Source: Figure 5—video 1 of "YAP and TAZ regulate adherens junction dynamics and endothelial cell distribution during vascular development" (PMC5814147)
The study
The authors delete or activate YAP and TAZ in endothelial cells of mouse retinas and knock them down in cultured human umbilical vein endothelial cells (HUVECs), then examine vessel growth, cell-cell junctions, migration and signalling.

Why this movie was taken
In fixed HUVECs stained for VE-cadherin, a protein of adherens junctions, the authors sorted junctions by appearance into five classes: straight, thick, thick to reticular, reticular and fingers. This movie follows junctions in live HUVECs expressing VE-cadherin-EGFP from an adenovirus. It is a single panel, shown in inverted grey, so darker means more VE-cadherin-EGFP. The caption names no knockdown; the cells are probably controls, but this is not stated. A black arrowhead and a red dashed line are drawn on the frames; the caption does not explain them. Confocal, 63x oil objective, 37°C, one image every 260 s; the printed clock runs from 0 to 77 min. Scale bar 20 µm.

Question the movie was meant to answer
What do the junction classes seen in fixed cells correspond to in living cells, and how does the shape of a junction behave over time?

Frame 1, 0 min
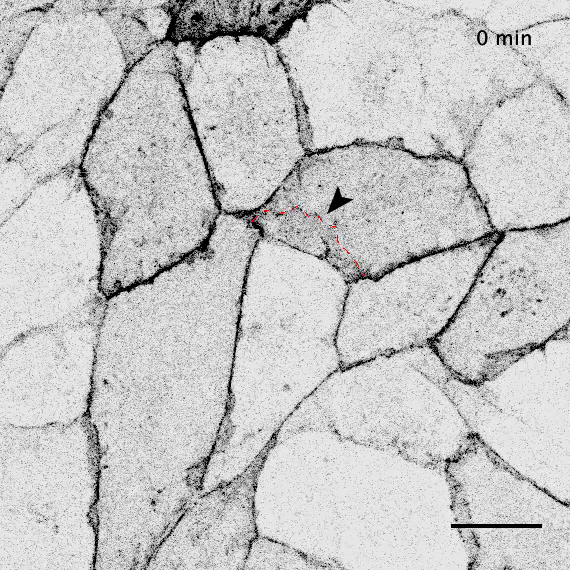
These endothelial cells form a confluent monolayer held together by adherens junctions, where VE-cadherin on one cell binds VE-cadherin on its neighbour and connects through catenins to actin. In other endothelial studies, straight junctions lie along cortical actin bundles parallel to the border, fingers form where actin pulls across it, and VE-cadherin plaques form where Arp2/3-driven lamellipodia overlap an adjacent cell [PMC7815704]. Such remodelling lets cells move over each other and exchange neighbours while staying attached [PMC6119192]. The movie tests whether these classes are fixed types of contact or passing states of one junction.

The sheet is nearly closed, with polygonal cells, yet its junctions already differ. A sharply outlined pale spot about 6 µm wide beside the very dark top cell could be a small gap or a bit of weakly expressing cell. Most junctions are narrow, continuous VE-cadherin lines, consistent with straight junctions. Others are thicker and ragged, such as the lower border of the large cell at upper left, and a few widen into diffuse bands. Beneath the arrowhead, VE-cadherin fills a patch up to roughly 8 µm wide between a thin junctional line and the dashed line. The patch is probably an overlap between neighbouring cells, with the dashed line tracing its far edge. Signal varies between cells, probably because they took up different amounts of virus, so darkness alone is a poor guide to junction strength. One frame cannot show whether the patch is growing or shrinking.

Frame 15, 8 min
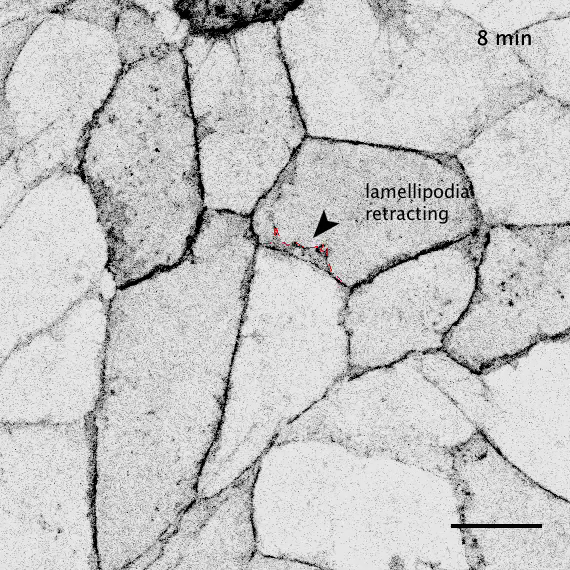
One of the overlapping cells is withdrawing its lamellipodium, so the wide VE-cadherin patch is collapsing back toward a linear junction. The on-screen label confirms that the dashed line follows the lamellipodial edge. The overlap narrows from a maximum of about 8-9 µm to 7-8 µm by 4 min and about 4 µm by 8 min, roughly 0.5 µm/min; midway along the border it is already down to about 2 µm. The lamellipodium probably belongs to the pale cell below, because its far edge moves while the line on the pale cell's side stays within about 2 µm of its place, but the label does not say. The remaining strip looks denser and clumpier, perhaps because adhesions are being gathered as the overlap shrinks; in other HUVEC work, plaques cluster and join the junction as such lamellipodia retract [PMC7815704]. Retraction probably reflects less Arp2/3-driven actin growth plus actomyosin pull, neither visible here. The border stays continuous, so the cells reshape their contact without separating.

Other junctions change independently: the upper border of the same cell goes from ragged to smooth and straight, while the left border of the dark cell to its left widens into a diffuse band. Within minutes, then, one contact can change appearance, which favours passing states over fixed types. A pale spot about 3 by 5 µm has opened at that left cell's lower corner; its signal matches that of weakly expressing cells, so it may be a gap or such a cell no longer overlapped.

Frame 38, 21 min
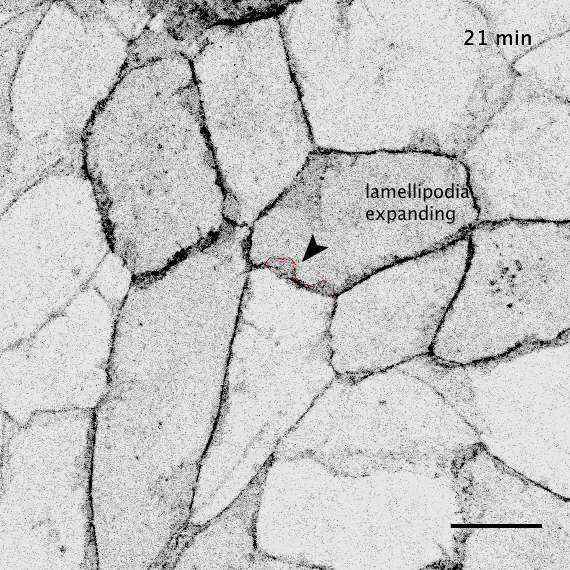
The overlap finishes collapsing, then the same border sends out new lamellipodia, so a junction can pass from reticular to nearly linear and back within minutes. By 17 min the contact is a thin, slightly kinked VE-cadherin line. By 21 min it carries two bulges, about 4 µm and 3 µm deep, which the label calls expanding. Growth of up to roughly 0.9 µm/min is somewhat faster than the preceding retraction. Probably local Rac-Arp2/3 actin growth has restarted, with VE-cadherin on the facing membranes forming new bonds across the overlap; neither the actin nor the bonds are visible.

A diffuse patch also widens inside the same cell's upper-left corner, while the dark cell's lower border becomes ragged. The short contact between the upper-middle and tall lower cells shrinks from about 10 to 4 µm, bringing the dark and arrowed cells closer, possibly toward neighbour exchange.

The pale spot at the dark cell's lower corner grows steadily, from about 3 by 5 µm to roughly 8 by 10 µm. It is either a widening gap where the cells meet or a weakly expressing cell being uncovered; VE-cadherin signal alone cannot tell these apart.

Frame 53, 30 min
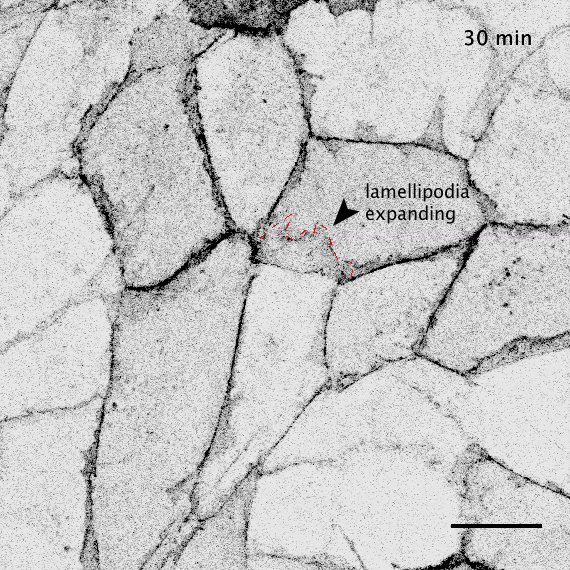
The marked border keeps extending lamellipodia: the two bulges merge into one overlap about 6 µm deep by 25 min, which reaches roughly 7-12 µm by 30 min with a lobed leading edge. Growth of about 1-1.5 µm/min fits continued actin-driven protrusion. The original junction line thins and fades to roughly half its earlier darkness as the patch spreads, while the patch stays darker than the interior of either cell. This suggests that VE-cadherin is redistributed from a concentrated line into scattered adhesions across the overlap, though two stacked membranes would add some signal too. The contact has thus returned to its wide, reticular state from 0 min.

Meanwhile, the diffuse patch in the same cell's upper-left corner collapses to a narrow band, and the dark cell's ragged lower border becomes a smooth arc. Overlaps on different borders of one cell therefore grow and shrink at the same time, which points to local control.

Neighbour exchange has not occurred; the upper-middle and tall cells still touch.

The pale spot by the dark cell's lower corner shrinks to a remnant about 4 µm wide at 25 min and is covered by 30 min, so it was a passing gap or uncovered pale region that the neighbours closed again.

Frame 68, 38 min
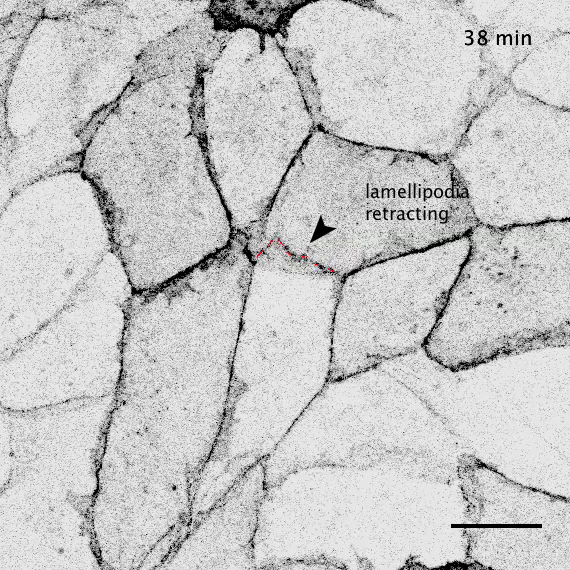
The marked lamellipodium has switched from growing to withdrawing, a second retraction of the same border, so its wide, reticular form is again a passing state. Midway along the contact, the overlap falls from about 9 µm to 5 µm by 34 min and 3 µm by 38 min, quick at first and then slower. The left part still projects about 6 µm while the right end is nearly closed, so protrusion and retraction are probably set locally along one border. VE-cadherin now forms a dotted line at the retreating edge, while the opposite limit of the patch stays faint. This fits adhesions being swept together as the edge pulls back, though membrane ruffling could also concentrate signal there.

Elsewhere, the dark cell's lower border sprouts short finger-like spurs from an intact line, perhaps where actin pulls across it. The upper-middle cell's right border, narrow at 34 min, widens into a diffuse band by 38 min. The arrowed cell's border with the upper-middle cell becomes thinner and straighter. Neighbouring contacts therefore remain out of phase.

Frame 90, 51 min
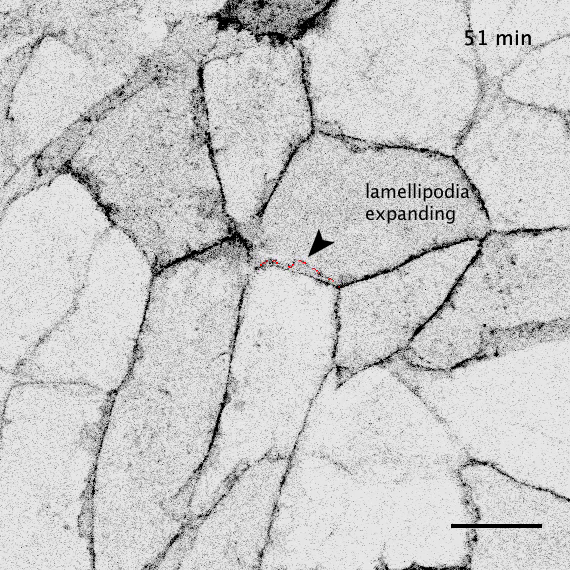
The marked border completes its second retraction and then starts a third round of protrusion, strengthening the view that reticular and linear forms are successive states of one contact. The retraction stalls first: a 4-5 µm overlap remains on the left at 43 min, then collapses by 47 min to a single thin, dotted VE-cadherin line. By 51 min two shallow bulges, about 2-3 µm deep, lie along that line, and the label reads expanding. Linear states at 17 and 47 min suggest a cycle of about 30 min, though two repeats do not establish a rhythm. Lamellipodial actin has probably restarted while VE-cadherin bonds keep the cells attached.

The dark cell's lower border loses its spurs and shortens from about 24 to 20 µm, perhaps under actomyosin tension. The upper-middle cell's right border narrows again, whereas broad overlaps open at the dark cell's upper left and at the lower corner of the far-right cell. Neighbour exchange near the marked border remains unresolved.

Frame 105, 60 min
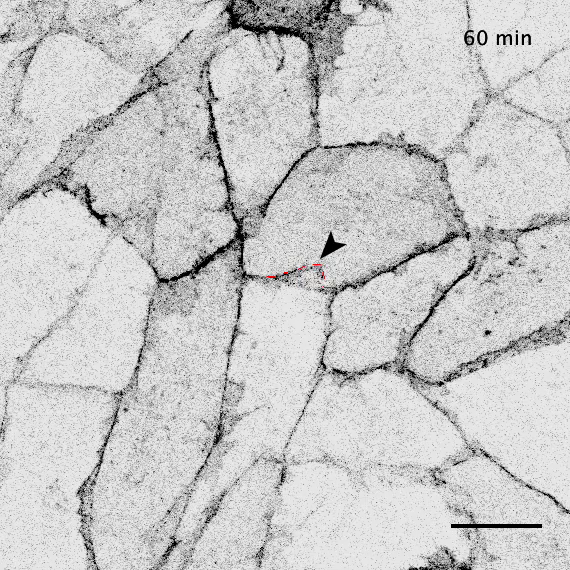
The third protrusion enlarges but then slows. The marked overlap deepens from about 2-3 to 5 µm by 56 min, then holds near that depth as its two lobes become one. The left part of the border instead tapers to a line, so linear and reticular forms coexist along one contact, again fitting local control of lamellipodial actin. The expanding label is gone by 60 min although the overlap remains open, so growth has stalled here without retraction.

At the arrowed cell's left end, a poorly defined contact with the tall cell beneath the dark cell becomes a continuous VE-cadherin line about 9 µm long. The upper-middle cell's contact with that tall cell has shrunk almost to a point. This moves toward neighbour exchange, but an overlap at the vertex hides whether the dark and arrowed cells touch.

The strongly expressing top cell's lower border grows thin fingers, while a diffuse overlap opens at its right corner and spreads down beside the upper-middle cell, probably a lamellipodium of the top cell; the arrowed cell's right border also broadens as it shifts inward. The far-right cell's lower-corner overlap collapses.

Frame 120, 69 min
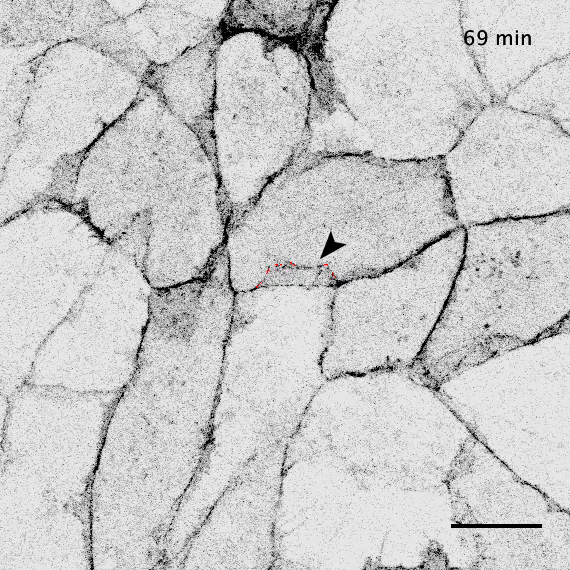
The third overlap does not retract but spreads sideways along the marked border. Its peak dips from about 5 to 4 µm by 64 min. The left part, still near 1-2 µm deep, then advances at roughly 0.8 µm/min, giving by 69 min a flat-fronted overlap about 5 µm deep and 17 µm long. Lamellipodial actin has probably restarted beside the stalled region. This phase has outlasted the previous protrusion, which weakens the idea of a 30-min rhythm.

Neighbour exchange now looks complete. By 64 min the dark and arrowed cells share a strong VE-cadherin line about 6 µm long, which persists at 69 min, and the upper-middle cell's tip has separated from the tall cell without a visible gap.

The top cell keeps pushing a broad, VE-cadherin-rich sheet down beside the upper-middle cell; by 69 min it reaches roughly 14 µm along that border and ends in a thin process, so it is probably a lamellipodium advancing over the pale neighbour. The dark cell's upper-right edge draws inward, leaving a wedge of probable overlap. The far-right cell's left border straightens while its lower border broadens into a reticular band, again showing local control within one cell.

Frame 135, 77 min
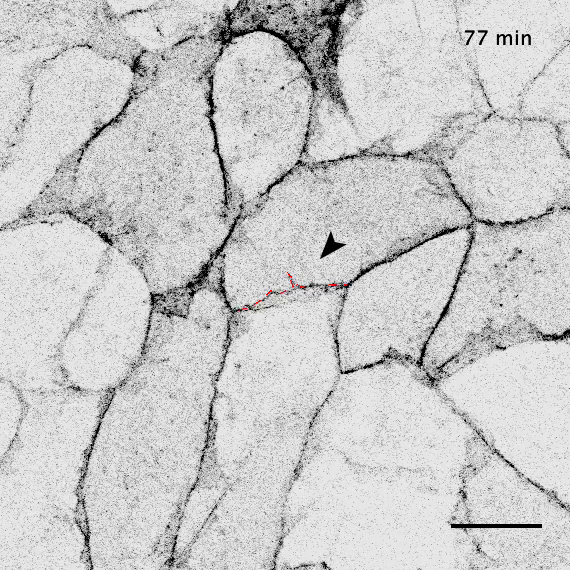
The marked lamellipodium grows once more and then withdraws abruptly, the third retraction of this border. The overlap swells to a smooth dome about 6 µm deep by 73 min. By 77 min its right half has closed to a dense VE-cadherin line, leaving a strip about 3 µm deep farther left. Locally, the edge withdraws at up to about 1.2 µm/min, similar to the fastest part of the previous retraction, probably because protrusive actin fails while actomyosin pulls. A spur about 3 µm long is traced projecting from the edge, perhaps where an adhesion held on. This protrusion lasted about 26 min against 13 min for the second, so the cycle is reversible but irregular.

The dark and arrowed cells lengthen their new contact from about 6 to 10 µm, supporting completed neighbour exchange. Meanwhile, the overlap beneath the dark cell shrinks to a dense wedge, and the top cell's fingers give way to a smooth border while its sheet beside the upper-middle cell keeps spreading. The classes therefore look like interchangeable states of junctions remodelling within a largely continuous sheet.

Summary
These endothelial cells remain attached through VE-cadherin while continually reshaping their contacts. At the marked border, a lamellipodium probably slides from the pale lower cell across the arrowed cell, spreading VE-cadherin over the overlap; withdrawal gathers it back toward a line. Arp2/3-driven actin growth and actomyosin pull are the likely motors, though neither is visible. An 8-9 µm overlap at 0 min collapsed to a thin line by 17 min, regrew to about 7-12 µm by 30 min, and collapsed again by 47 min. A third, longer protrusion spread sideways, reached about 6 µm by 73 min and largely closed by 77 min. The border advanced and withdrew at roughly 0.5-1.5 µm/min. Other borders smoothed, thickened, broadened or grew fingers out of phase with it, and from about 51 min the top cell spread a broad sheet beside the upper-middle cell. Between about 21 and 69 min, four cells exchanged neighbours: the upper-middle and tall cells separated while the dark and arrowed cells formed a contact. The sheet stayed largely continuous; passing pale spots, one reaching about 8 by 10 µm at 21 min and covered by 30 min, may have been gaps or uncovered weakly expressing cells.

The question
The movie answers partly. It strongly suggests that reticular junctions correspond to lamellipodial overlaps and narrow ones to contacts after retraction, although the name lamellipodia comes from the authors' label and no actin or membrane marker shows them. One border is wide at 0 min, linear at 17, wide at 30, dotted and linear at 47, wide at 73 and mostly narrow at 77 min. These forms are therefore reversible states lasting minutes. In other HUVEC work, Arp2/3-driven lamellipodia make VE-cadherin plaques that cluster into the junction on retraction [PMC7815704], which fits. Fingers are also transient: spurs at 38 min are gone by 51, and the top cell's fingers at 60 min are gone by 77. The thick and thick-to-reticular classes are less clear, probably intermediates. Forces and causes remain inferred. One field cannot test YAP/TAZ or class frequencies, and VE-cadherin-EGFP overexpression might alter dynamics; in another study it suppressed such lamellipodia [PMC5738342].

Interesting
1. Neighbour exchange without a visible gap. A vertex overlap at 60 min preceded the new dark-arrowed contact, which reached about 10 µm by 77 min. Overlaps may seal cells during exchange. Confidence: fairly high for exchange, low for sealing. Test: image at high speed with a permeability tracer while inhibiting Arp2/3.

2. One-sided protrusion. In all three rounds the marked edge lay on the arrowed cell's side and moved by up to about 12 µm, while the line on the pale cell's side stayed within about 2 µm of its place. The pale cell may therefore be the repeated protruder, perhaps through persistent Rac polarity. Confidence: high for side, moderate for ownership. Test: mix cells expressing two membrane colours with a Rac sensor, then activate or inhibit Rac locally in one cell.

3. Local, irregular switching. Narrow and overlapping segments coexist along one border (60 and 77 min), and the second and third protrusions lasted about 13 and 26 min. Local actin or adhesion feedback may set the timing rather than a cell-wide clock. Confidence: high for local differences, low for mechanism. Test: image actin, myosin and VE-cadherin together over many borders, with local myosin inhibition.

